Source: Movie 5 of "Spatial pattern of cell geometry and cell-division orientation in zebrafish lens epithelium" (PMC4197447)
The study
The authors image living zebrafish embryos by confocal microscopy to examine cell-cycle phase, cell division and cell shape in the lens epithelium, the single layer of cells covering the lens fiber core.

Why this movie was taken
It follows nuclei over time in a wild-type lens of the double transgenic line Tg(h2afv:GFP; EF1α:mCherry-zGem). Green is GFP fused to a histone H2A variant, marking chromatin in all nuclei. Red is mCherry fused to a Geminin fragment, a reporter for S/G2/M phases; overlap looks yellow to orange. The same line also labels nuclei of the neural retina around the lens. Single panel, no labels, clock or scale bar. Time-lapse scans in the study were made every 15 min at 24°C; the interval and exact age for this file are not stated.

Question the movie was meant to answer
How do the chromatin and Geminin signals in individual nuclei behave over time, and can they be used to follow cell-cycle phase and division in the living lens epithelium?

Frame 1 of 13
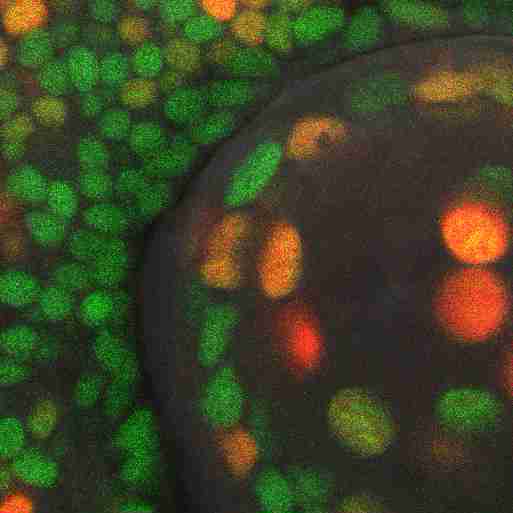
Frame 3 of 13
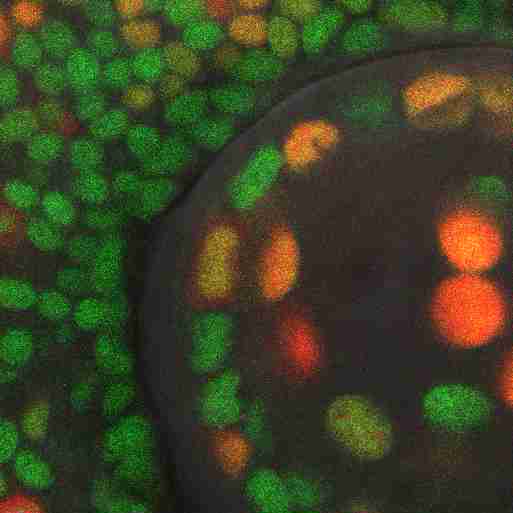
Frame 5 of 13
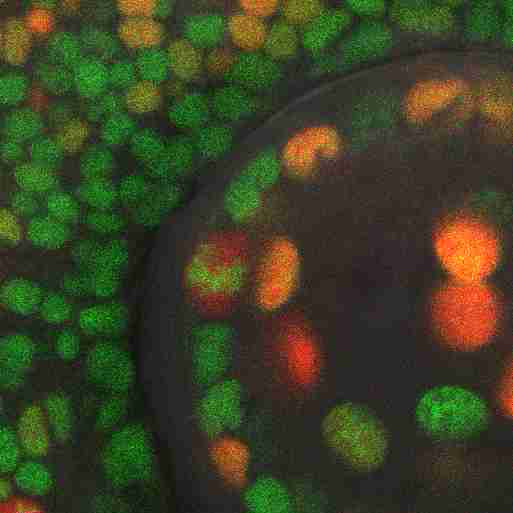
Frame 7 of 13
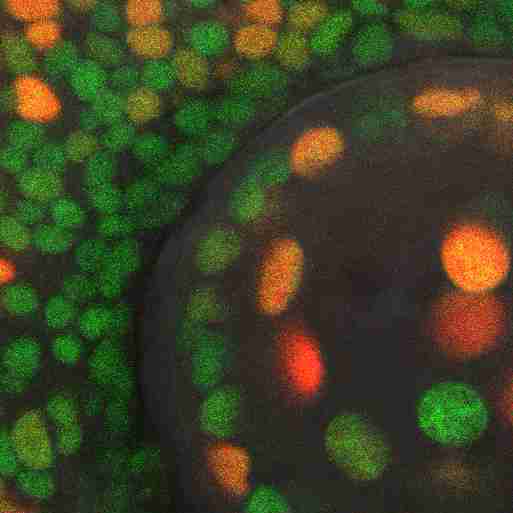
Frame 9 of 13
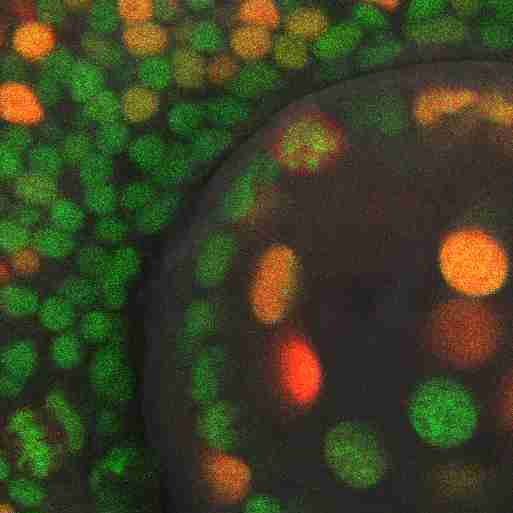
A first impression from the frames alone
One fiber-core nucleus travels most of a nuclear diameter relative to its neighbours and changes shape. Seen: the stacked central nuclei, the H2A-poor nucleus and the fading oval nucleus drift together. This nucleus instead moves steadily toward the fading oval nucleus and closer to the dim central nucleus. Its displacement relative to the upper central nucleus approaches its own diameter, and it is fast over frames 11-13. It starts as a flattened oval, is nearly round in frames 7-10, then is oval again, and stays bright throughout. Rigid drift cannot explain this because the neighbours do not follow. Inference: the nucleus is being moved inside an elongating fiber cell, or its cell is repacking past its neighbours, by motors or by squeezing from adjacent fibers. That it is Geminin-poor while nearby core nuclei are Geminin-rich could mean it is at a later stage of differentiation. A slipping section cutting a tilted nucleus could account for part of the shape change, and two nuclei succeeding each other in the section is a less likely alternative. The notes do not describe this movement.

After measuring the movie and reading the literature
A lens fiber nucleus slides past its neighbours
In one living zebrafish lens, one nucleus inside the fiber mass shifted by most of its own width relative to five neighbouring nuclei in about three hours, and a depth scan of the same lens argues against a slipping focal plane as the cause.

Two limits come first: this is one nucleus of six tracked, in one lens, and the depth control covers only the time of frame 5.

The lens core is built from tightly packed fiber cells. In this movie, made to show mitosis in the epithelium, one large Geminin-poor fiber nucleus does not stay in formation. Five neighbouring core nuclei drift together and shift by at most 16 pixels relative to each other. The green nucleus ends 50-58 pixels from where each of the five predicts, leftward and somewhat up, about 0.8-0.9 of its long axis. With the Fig. 1 scale and times this is about 6-7 micrometres in 3 hours (inferred). The motion is irregular: it jumps back at frames 10-11, and the largest step is the last. The profile goes from oval to nearly round to oval and tilted.

The serious doubt was the focal plane, which does slip: one neighbour fades and another brightens. Movie 1 proved to be a depth scan of the same lens at the time of frame 5 (correlation 0.97, slice 21). Stepping through the nucleus in depth moves its centroid at most about 8 pixels right and 16 down. The movie's shift is larger and opposite, while the plane slipped about 1-2 slices. The same scan shows the fading oval sliding downward with depth, as its own small residual in the movie does, so the control can detect slip. At frame 5 the tilted, stationary nucleus is therefore rejected.

What remains open is the end of the movie. About half of the leftward shift occurs in frames 10-13, without a depth scan. A second, rounder green nucleus lies deeper, and the profile is round just before the jump. It lies on the wrong side, deeper than the plane reached, and no double profile is seen, so I put a handover at about 12%. The area also grew while the matched slice stayed the same, so the nucleus may have moved in depth, turned or grown too.

Mechanism is untested. No membrane is labelled, so nucleus-in-cell and whole-cell movement look alike. A blurred neighbour moving the opposite way is a weak hint of sliding. The differentiation link is speculation; by 49 hpf almost all fiber nuclei are Geminin-poor.

The source paper does not report the movement in the text, figures and supplement read. The nearest paper opened, in mouse, shows fiber nuclei changing position along the cell, dependent on actomyosin. What is left is a tracked sideways shift in the zebrafish core; an earlier 3D time-lapse could not be checked. A new case of a known kind, needing a second lens.

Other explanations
1. Focal slip through a tilted, stationary nucleus: about 6% for the displacement. For: the lower central nucleus dims (red 151->49), the red one brightens (136->189), so slip exists. Against: wrong direction and too small in the same lens at frame 5. Not tested at frames 10-13.
2. Two nuclei succeeding each other: about 12%. For: a second, rounder green nucleus appears from slice 27; the profile becomes round in frames 9-10 and position and shape jump at 10->11. Against: it lies about +20,-15 main px from the first, to the right; it is 4-5 slices below the plane reached; it is dimmer (101-126 against about 150); no double profile in the 10 frames viewed.
3. Movement of the nucleus in depth as well as in plane: likely as an addition. Its area rises 1486->2598 px over frames 1-6 while the best-matching slice stays 21, so global slip does not account for all of it; growth or turning are alternatives.
4. Drift, rotation or growth of the lens: <2%.
5. Motor-driven movement, passive squeezing or whole-cell repacking: cannot be separated without a membrane label.
6. Geminin-poor as later differentiation: untested. Movie 2 at 49 hpf shows nearly all fiber nuclei Geminin-poor, consistent but not a test of this cell.

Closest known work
Nearest opened: PMC10911273 (passages), mouse lens. Fiber nuclei stay basal during axis turning and move apically at curve conversion, and inhibitors of ROCK, myosin and actin change their position. Same: fiber nuclei change position during differentiation. Differs: mouse, secondary fibers, along the cell's length, not one core nucleus tracked against its neighbours. Left as new: a tracked sideways shift of one nucleus in the zebrafish fiber core.
PMC6215396 (opened, passages): zebrafish lens, same laboratory; no fiber nuclear tracking in the passages read.
PMC1183199 (opened, passages): primary fibers elongate in a circular fashion in the centre of the lens, transition zone at 36 hpf; no nuclear movement in the passages read.
PMC7538155 (abstract only): zebrafish retina, crowding drives nuclear movement; a different tissue.
Greiling and Clark 2009, a 3D time-lapse of early zebrafish lens (title recalled), was not returned by search and could not be checked; it may already show such rearrangements.

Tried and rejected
The first script merged touching nuclei and was replaced by seeded watershed; one failed point (ellipse, frame 5) was dropped. Two registration scripts failed on code errors and were rerun. In the z-stack the green track beyond slice 25 switches to the deeper nucleus and is not used. The planned yellow-nucleus track was cut off in the output, so only its a check segmentation is cited.
Results against the reading: the backward jump at 10->11; the round profile at 9-10 resembling the deeper nucleus; falling registration quality; area growth without a change of matched slice; distance to the dim central nucleus nearly unchanged at the end. My earlier statement that slip explains the early area gain was too strong and is withdrawn. Literature searches gave no closer zebrafish case.

